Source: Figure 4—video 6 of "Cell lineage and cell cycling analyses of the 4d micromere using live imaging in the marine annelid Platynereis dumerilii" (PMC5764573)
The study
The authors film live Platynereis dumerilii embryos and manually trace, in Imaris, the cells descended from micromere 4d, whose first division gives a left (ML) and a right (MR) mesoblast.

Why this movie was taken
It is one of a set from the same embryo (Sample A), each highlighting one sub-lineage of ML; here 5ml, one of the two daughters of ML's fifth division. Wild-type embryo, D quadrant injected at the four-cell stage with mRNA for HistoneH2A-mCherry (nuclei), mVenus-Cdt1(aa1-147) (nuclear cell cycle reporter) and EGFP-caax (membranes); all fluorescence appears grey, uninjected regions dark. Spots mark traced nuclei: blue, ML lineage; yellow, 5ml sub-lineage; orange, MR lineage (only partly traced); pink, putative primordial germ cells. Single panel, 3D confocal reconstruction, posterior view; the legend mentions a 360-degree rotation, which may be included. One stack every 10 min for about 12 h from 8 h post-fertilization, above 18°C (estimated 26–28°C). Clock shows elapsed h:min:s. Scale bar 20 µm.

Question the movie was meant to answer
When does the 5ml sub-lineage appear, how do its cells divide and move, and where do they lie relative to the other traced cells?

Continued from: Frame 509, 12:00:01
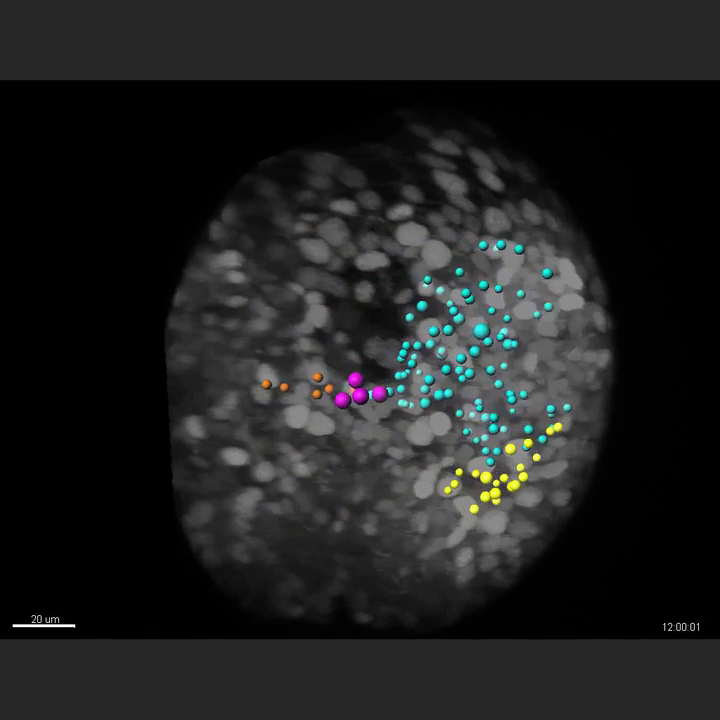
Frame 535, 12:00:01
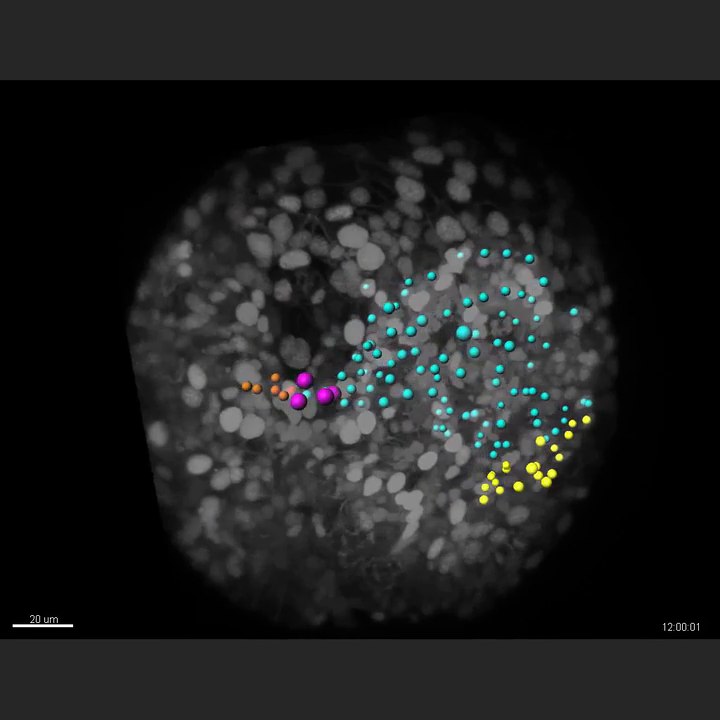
The embryo is still held at 12:00, so no cell divides or moves, and the turn only spreads the left mesoblast's progeny further into view. Leaving aside the few among the germ cells, the ML nuclei now cover about 80 µm across, up from just under 60, while their height stays near 67 µm. The probable left mesodermal band is therefore about as broad as it is long, a fan that narrows toward the germ cells at the midline; my earlier 55 µm width was foreshortened.

5ml keeps its curved row at the fan's outer corner, about 43 µm long, and touches other ML nuclei mainly at its lateral end, where companion tracings place the 6ml clone. It shifts opposite to the germ cells, so the two lie at different depths, far apart at opposite ends of the lineage.

Paired large untraced nuclei sit on either side of the germ cells, supporting their midline position. The larger spot mid-fan is a 7ml descendant; the mesoblast's own late descendants, from 8ML, form the fan's narrow tip beside the germ cells, so the mesoblast line has stayed next to its earliest daughters.

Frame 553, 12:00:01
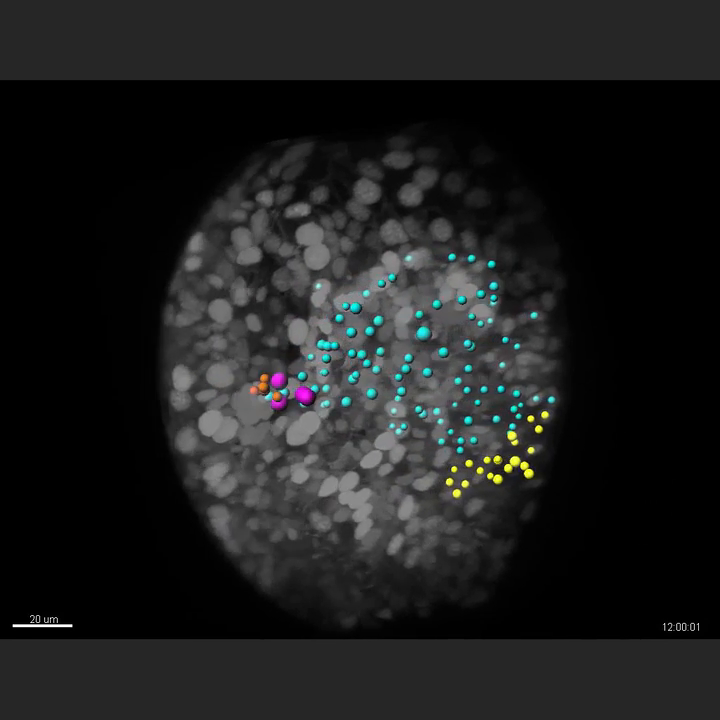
Nothing develops here, because the embryo is still held at 12:00. The continuing turn shows the left mesoblast's progeny nearly face-on. The ML fan stays about 80 µm wide and 65 µm high, and most of its nuclei shift together instead of spreading further. That supports a broad, gently curved layer whose size is now close to its true extent.

5ml keeps the same outer corner, with about 20 nuclei along a curve roughly 40 µm across. It now shifts the same way as the germ cells, so the opposite shifts I noted last time depended on the viewing angle, but the two remain at opposite ends of the left lineage. Other ML nuclei touch 5ml mainly at its lateral end, so lineage borders still look largely intact.

The traced MR nuclei collapse from a row about 15 µm long into a cluster beside and behind the germ cells. They therefore probably form a row extending in depth away from the midline. Two germ cells overlap in this view; none is lost.

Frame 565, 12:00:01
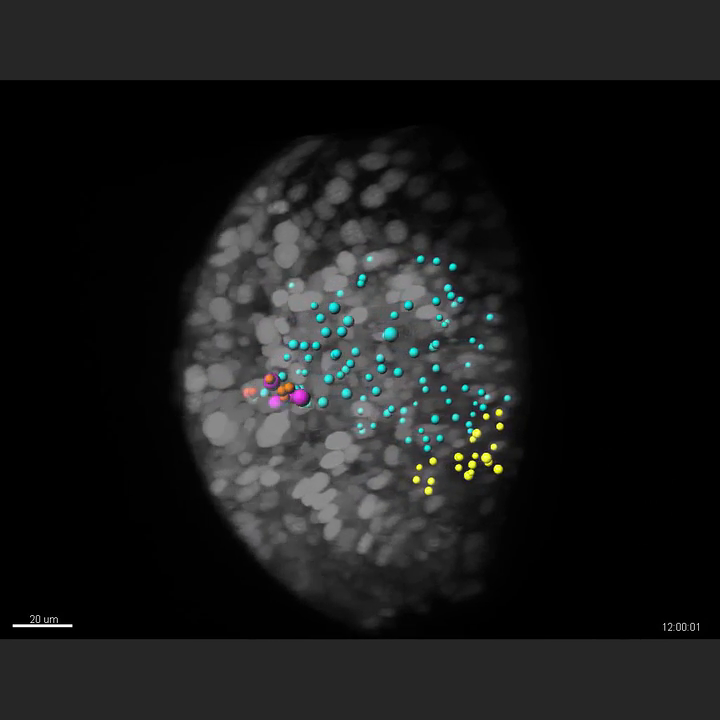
The embryo is still held at 12:00, so no cell divides or moves, and the turn only tests how the two mesoblast lineages are arranged in depth. The 5ml clone again shows two uneven parts: five nuclei stand about 8 µm apart from roughly sixteen others, because the nuclei bordering the gap shift less than the five do. They probably lie at different depths, so my "one loose clone" understated this substructure. If this view is nearly opposite the earlier one that showed the gap, though, it is not fully independent evidence. Other ML nuclei still touch only the larger part.

The ML fan narrows to about 74 µm while its height stays near 63 µm, as a curved sheet would when turning away from face-on.

About six MR nuclei spread out again, several passing in front of the germ cells. That places these MR cells on the inner, anterior side of the germ cells, fitting a right band that extends forward. Two germ cells now overlap and look like one.

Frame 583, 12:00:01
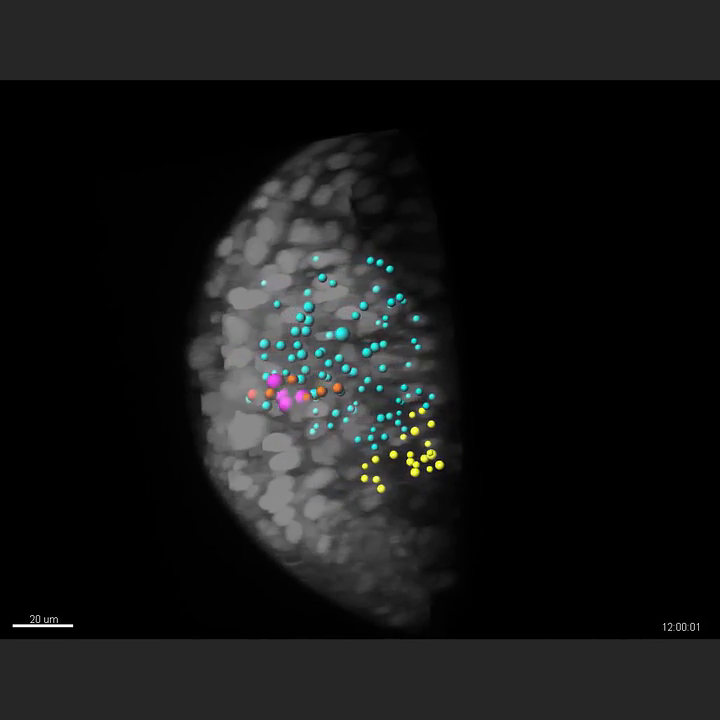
The embryo is still held at 12:00, so no cell divides or moves, but the turn toward its right side sorts the two mesoblast lineages by depth. The ML nuclei shift one way by about 16 to 20 µm, the leading MR nuclei shift the opposite way by about 16 µm, and the germ cells hardly move. The germ cells therefore lie at an intermediate depth, which strengthens their place at the midline between left and right progeny.

The six or so traced MR nuclei open from a cluster into a row about 28 µm long, reaching some 12 µm anterior to the foremost germ cell. That supports a right band extending forward like the left one, although MR is only partly traced.

5ml still occupies the anterior corner of the left fan, roughly 20 to 45 µm ahead of the germ cells, and other ML nuclei reach nearly as far. One 5ml nucleus now sits between the five-cell group and the rest, so the "two parts" are again better read as one uneven clone. All four germ cells are distinguishable again.

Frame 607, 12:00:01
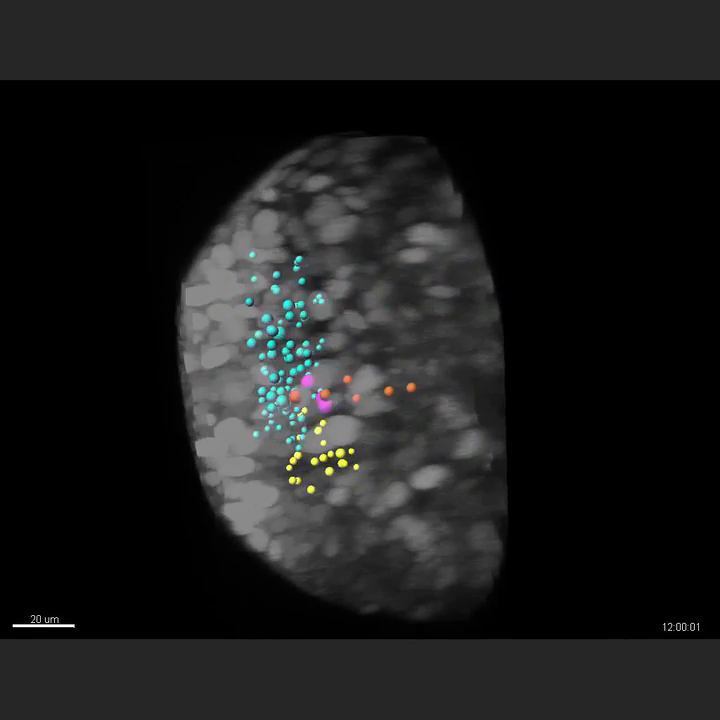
The embryo is still held at 12:00, so no cell divides or moves. The turn past right profile, back toward the posterior view, compares the two sides. The ML sheet closes from about 62 to 25 µm wide while staying about 64 µm long. This second near edge-on view supports a thin, curved layer, though it may be close to the reverse of the first and so not fully independent.

The MR nuclei swing away from the sheet into a row about 38 µm long, so my 28 µm was foreshortened. The row runs from the germ cells away from the left progeny, fitting a right band that extends laterally as well as forward. At least two germ cells are visible at the junction, with the others probably hidden.

The 5ml nuclei project about 11 µm beyond the strip, again suggesting that this corner bends out of the sheet's main plane. They now form an irregular curve with no clear gap, favouring one uneven clone, and other ML nuclei overlap it only at one end.

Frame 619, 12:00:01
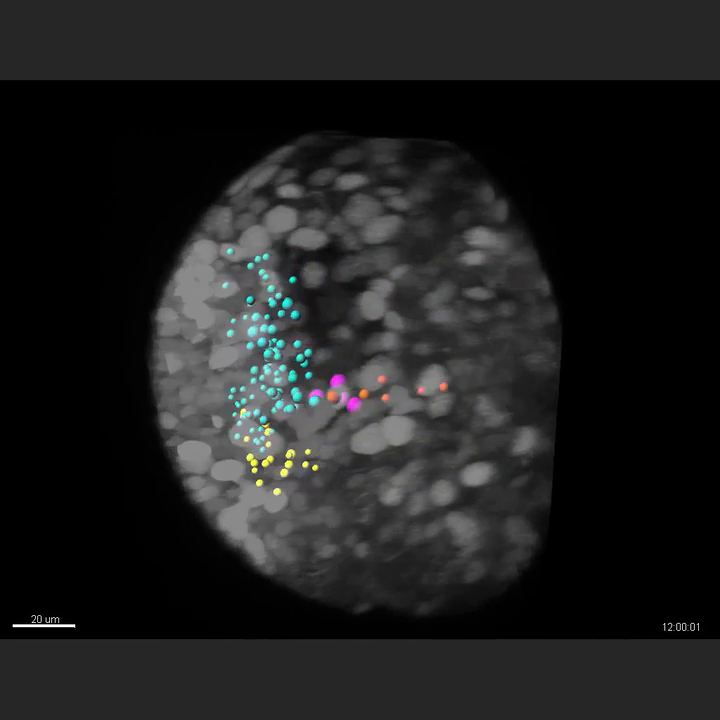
The embryo is still held at 12:00, so no cell divides or moves, but the turn back toward the posterior view shows how one lineage links the midline to the flank. The germ cells, the traced MR nuclei and the most medial ML nuclei shift together by about 10 µm, while 5ml and the neighbouring ML nuclei shift 11 to 13 µm the other way. The ML sheet therefore runs continuously from the germ cells at the posterior midline to 5ml, deeper and more anterior. It passes edge-on at roughly 22 µm wide and reopens to about 29 µm.

All four germ cells are visible again, confirming that the others were only hidden. The ML nuclei right beside them are 8ML's few descendants, as companion tracings of this embryo show, and MR nuclei interleave with them, so both mesoblast lineages reach the germ cells.

Four or five 5ml nuclei now overlap other ML nuclei in projection, but this may be alignment in depth rather than mixing. The unlabelled gap reopens beside the sheet.

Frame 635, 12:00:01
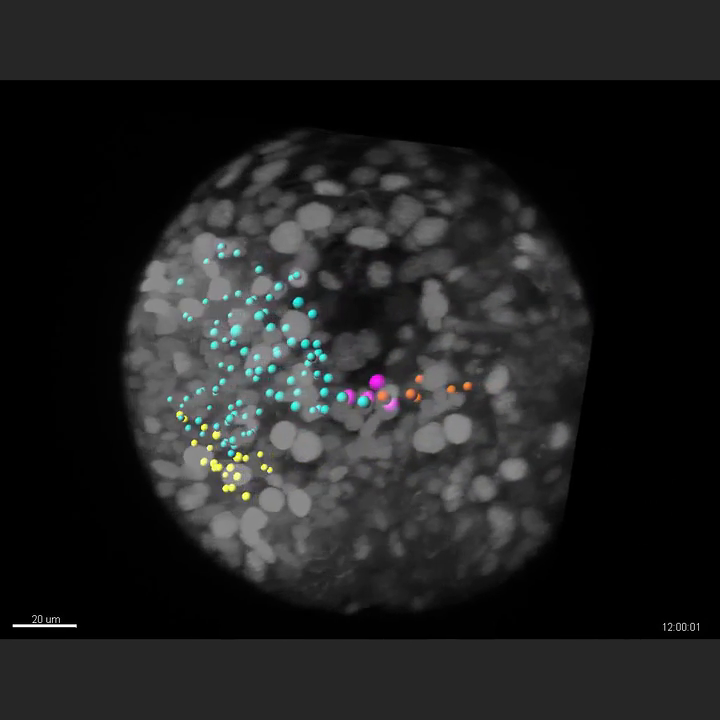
The embryo is still held at 12:00, so no cell divides or moves. The turn back toward posterior view reopens the left mesoblast's progeny from an edge-on strip (about 28 µm wide) to about 60 µm, with height unchanged near 65 µm, again as expected for a curved sheet.

The germ cells and medial nuclei shift one way by 10 to 15 µm and 5ml the other way by roughly 10 to 20 µm. The 5ml end beside other ML nuclei shifts most, so that end lies deepest, and the clone itself runs in depth. Most of the earlier overlap resolves, leaving 5ml along the sheet's edge with limited contact, so it was largely alignment rather than mixing.

Outer MR nuclei shift less than medial ones, fitting a right band that deepens away from the midline. Paired large untraced nuclei flank the germ cells, again marking that midline. The mesoblast's last descendants, from 8ML, sit between the germ cells and the sheet's medial edge, at the opposite end of the left lineage from 5ml.

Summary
The mesoblast ML behaves like a stem cell. It buds small daughters (3ml, 4ml), then larger ones, at intervals of about 20–50 min: 5ml by about 1:10, 6ml by 1:55, 7ml by 2:22 and 8ml by 3:13. After that the cell tracers call 8ML stays beside the germ cells and divides rarely, while the daughters, first of all 8ml, multiply into the probable left mesodermal band. 5ml pauses, condenses its chromosomes at about 2:51, and its clone has two cells at 3:05, three by 3:52, six by 5:15, eleven or twelve by 7:04 and eighteen to twenty by 9:50, with staggered divisions and a cycle that probably lengthens. From about 10:40 the count barely rises and the clone loosens along one edge of the band.

The four putative germ cells start as two pairs, gather near the midline and never visibly divide. After 12:00 only the view rotates. It shows ML's progeny as a broad, thin, curved layer running from the posterior midline around the left flank, with traced MR descendants extending to the right.

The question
The movie answers this mostly clearly. 5ml is first seen by 1:10, and frames from 2:51 to 9:50 show staggered divisions producing about 20 cells. Movement is partly answered: the clone stays together, and a side view of the same embryo shows it moving forward as a group, from about 22 µm anterior to the germ cells at 3:52 to about 50 µm by 8:12. It then loosens modestly after 10:40, but whether by migration, intercalation or passive stretching cannot be told. Its position is clear from the rotation: a lateral, anterior corner of the left ML layer, about 15–45 µm anterior to the germ cells in profile, meeting other ML cells mainly at one border, chiefly 6ml's progeny. Traced MR cells lie across the midline. Late counts are approximate, exact division times are limited by 10-min stacks, and fates are not shown.

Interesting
1. The germ cells from both sides gather (the fourth by about 3:05) without dividing for 12 h while neighbours cycle. This suggests arrest or a very long cycle, in line with EdU pulses that label these cells only around 6–8 hpf (PMC3348064). I am confident about the absence of visible division, less so about the cause. Separate quantification of Cdt1 could stage them, and ablating neighbours would test whether they are moved passively.

2. 5ml's clone spreads as its numbers level off. Its length rises from about 22 to 35 µm in posterior view but only from about 28 to 35 µm in side view, so much of the apparent lengthening was hidden in depth, and true spread grows by about 20%. I am moderately sure that some rearrangement adds to division. 3D tracking with the membrane label, plus blocking division or actomyosin late, would separate the causes.

3. The mesoblast line slows sharply after its eighth division. Companion tracings show 8ML as a single cell beside the germ cells from about 3:13 until about 6:50 and only five or six cells at 12:00, whereas its larger sister 8ml goes on dividing unequally about every 45 min. This could mark the shift from making segmental mesoderm to founding a slow posterior reserve. I am sure of the slowing but not of the fate. In other work the posterior growth zone's cells take up EdU only from about 14 hpf (PMC3348064), though ages are not directly comparable because this embryo was kept warmer. Following 8ML's cells to later larvae with a growth-zone marker would test it.

